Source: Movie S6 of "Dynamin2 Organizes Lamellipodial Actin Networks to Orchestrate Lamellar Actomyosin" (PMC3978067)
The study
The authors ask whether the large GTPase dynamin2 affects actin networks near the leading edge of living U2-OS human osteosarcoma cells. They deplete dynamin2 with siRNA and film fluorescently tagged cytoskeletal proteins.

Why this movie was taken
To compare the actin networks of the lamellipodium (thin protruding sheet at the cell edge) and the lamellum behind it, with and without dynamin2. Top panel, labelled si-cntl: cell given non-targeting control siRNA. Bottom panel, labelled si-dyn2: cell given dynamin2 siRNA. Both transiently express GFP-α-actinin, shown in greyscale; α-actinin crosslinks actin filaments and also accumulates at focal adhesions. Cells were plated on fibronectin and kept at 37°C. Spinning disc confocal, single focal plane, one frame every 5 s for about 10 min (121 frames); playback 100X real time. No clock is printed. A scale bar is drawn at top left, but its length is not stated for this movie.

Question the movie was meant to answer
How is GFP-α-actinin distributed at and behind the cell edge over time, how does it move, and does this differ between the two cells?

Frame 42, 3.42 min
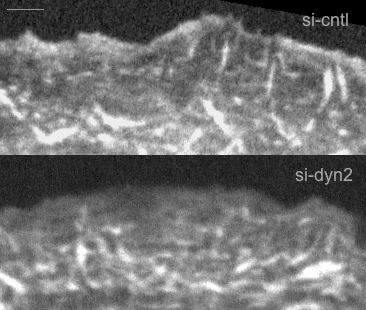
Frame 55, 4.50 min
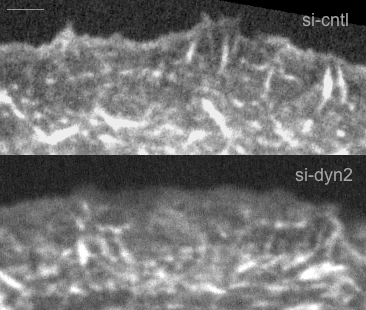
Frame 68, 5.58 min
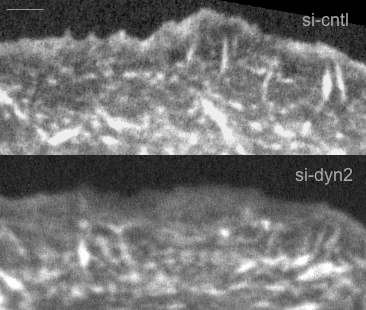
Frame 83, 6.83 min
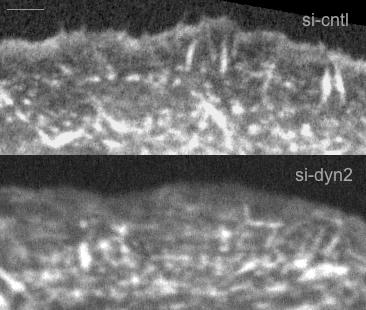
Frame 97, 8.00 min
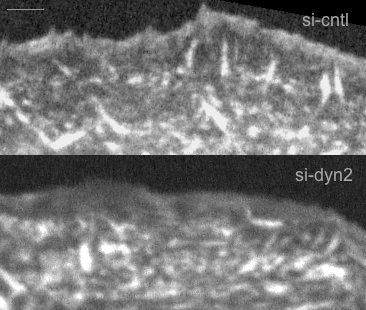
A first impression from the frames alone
Protrusions slide toward the lobe, opposite to what the visible bundle tilt predicts. A peak moves from the outer flank toward the lobe from about 2.7 to 4.5 min at close to one bar length per minute, and later spikes (about 5.4-6 min) go the same way. My summary offered oblique bundles swept by inward flow as a cause. The strands visible beneath the flank have their outer ends farther from the lobe, so purely inward flow would move their contact with the edge away from the lobe. The creep toward the lobe is also far too slow to carry the peaks. A travelling zone of actin assembly, or an unseen set of bundles with the opposite tilt, becomes more likely. The single direction is unexplained.

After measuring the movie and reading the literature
Small spikes slide sideways along a cell's edge
In one crawling human cell, most small peaks on one flank run sideways along the edge toward a fixed bulge, but some go the other way, other cells show no such preference, and sideways sliding of such spikes is already described.

At the front of a cell, a thin sheet of actin grows at its edge and slides inward. The first reader saw small peaks on the control cell's flank move sideways toward a fixed lobe, and thought this conflicted with the tilt of strands beneath.

The test that would settle the cause, a marker for actin assembly or spike tips, is not in this movie. What follows on mechanism is inference.

The sideways movement is real. On the left flank 8 of 11 tracks go toward the lobe and 3 go away. Five hand-anchored ridges move at 2.0-3.9 px per frame, or 0.65-1.26 bar lengths per minute. One path, joined by eye, covers about five bar lengths. Only two of the five reach the stationary edge of the lobe. Adhesion-like strands stay still, so drift is not the cause.

The claim of a single direction fails. Slower ridges on the same flank move away, and the bias measured by Fourier analysis is within 1.6 SD of its null. In four other movies lateral movement is common, but 23 tracks go toward the lobe and 28 away.

The geometry is partly right. Strands below the flank lean outward, by 34 and 52 degrees. The network near the edge flows inward at about 1.5-2.3 px per frame and at most 0.28 sideways, so it does not carry the peaks. But the strands sit deeper, in the slow lamellum, and do not travel with them. They are probably separate structures, so the contradiction mostly goes away.

Two causes remain. Either the site of assembly travels along the edge (about 0.5), or the peaks top short bundles tilted toward the lobe (about 0.35). For the first: the foot is nearly upright in four of five peaks, although 51-68 degrees would be needed. For the second: deeper bands behind three of five peaks lean toward the lobe, and one matches the predicted speed. Any moving source on a flowing network would leave such a trail, and edge slope may bias the foot measure, so neither decides. The slow outward ridges do not follow the tilt rule either.

The figure that cites this movie, Fig 3, has kymographs only across the edge; the passages read and Fig 1 report no movement along it. Elsewhere it is known: filopodia in melanoma cells converge from both sides or all move one way (PMC2910478), and fibroblast bundles drift at the speed set by flow and tilt (PMC7296148). This is an ordinary case in one cell.

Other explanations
(1) Bundles tilted toward the lobe and swept by flow, v_lat = v_flow x tan(tilt): about 0.35, not excluded. FOR: bands at 10-27 px behind R3, R4, R5 lean toward the lobe by 26, 60, 34 deg; predicted 0.8, 2.8, 1.1 against observed 2.0, 2.9, 2.4 px/frame, so 1 of 5 fits in speed and 3 of 5 in sign. AGAINST: R1 and R2 lean -58 and -56 with wide bootstraps; foot lean has the sign of the motion in only 2 of 9 moving ridges (R2, whose bootstrap spans zero, and right-flank f6-25). The foot measure may be biased by edge slope, and any mark left by a moving edge on an inward-flowing network leaves such a trail, so neither test decides. (2) Visible outward-leaning lamellar strands move the peaks: wrong direction for the fast ones. They predict the right sign for the two slow outward ridges, but the lean measured under those ridges was opposite (+24, +20 foot; +14, +38 deeper), so that link is not supported. (3) Network translation or drift: <0.05. (4) Edge folding seen in one focal plane: about 0.1; bright folds near f69-73.

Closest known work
Nearest: PMC2910478 (opened). In B16F1 cells filopodia move laterally along the lamellipodium, in some cells converging from both sides at the centre, in others all one way; alpha-actinin-1 imaged. Same: directional and converging patterns. Differs: clear bundles, cell type, link to turning. PMC7296148 (Lange 2020; opened): circular edge kymographs of fibroblasts; bundles drift laterally, move toward each other, fuse and sometimes pause; 0.16 um/s lateral, 0.14 um/s flow, mean tilt 49 deg, v_lat = v_retro tan(alpha). Same: drift, merging, lateral speed of the order of the flow. Differs: disk-shaped cells; tilt unresolved here. Abstract only, not opened: PMC7380942 (Rac1/RhoA waves); PMC5206285 (model of filament ends flowing laterally by polymerization). Left as new: only that it occurs in this U2-OS cell, with 2 of 5 peaks ending at a fixed lobe.

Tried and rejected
3-D structure-tensor flow recovered a synthetic case but gave unusable values on the real movie. Direct radial cross-correlation and first STICS were biased by the fixed brightness gradient; replaced by depth-profile-subtracted correlation, itself not tested on synthetic data. Streak-speed search gave inconsistent values, 0.25-2.0 px/frame. FFT direction ratio has little power. Deep tilt search is unstable for R1, R2, L1, L2. Foot tilt on the right flank: f6-25 right sign (-28), f80-101 wrong sign (+38, wide). Si-dyn2 panel has fewer ridges (9 against 28 tracks) but is one cell with a blurrier edge: no claim. Pixel size not stated, so speeds are in bars. Not possible here: marker for assembly or tips.

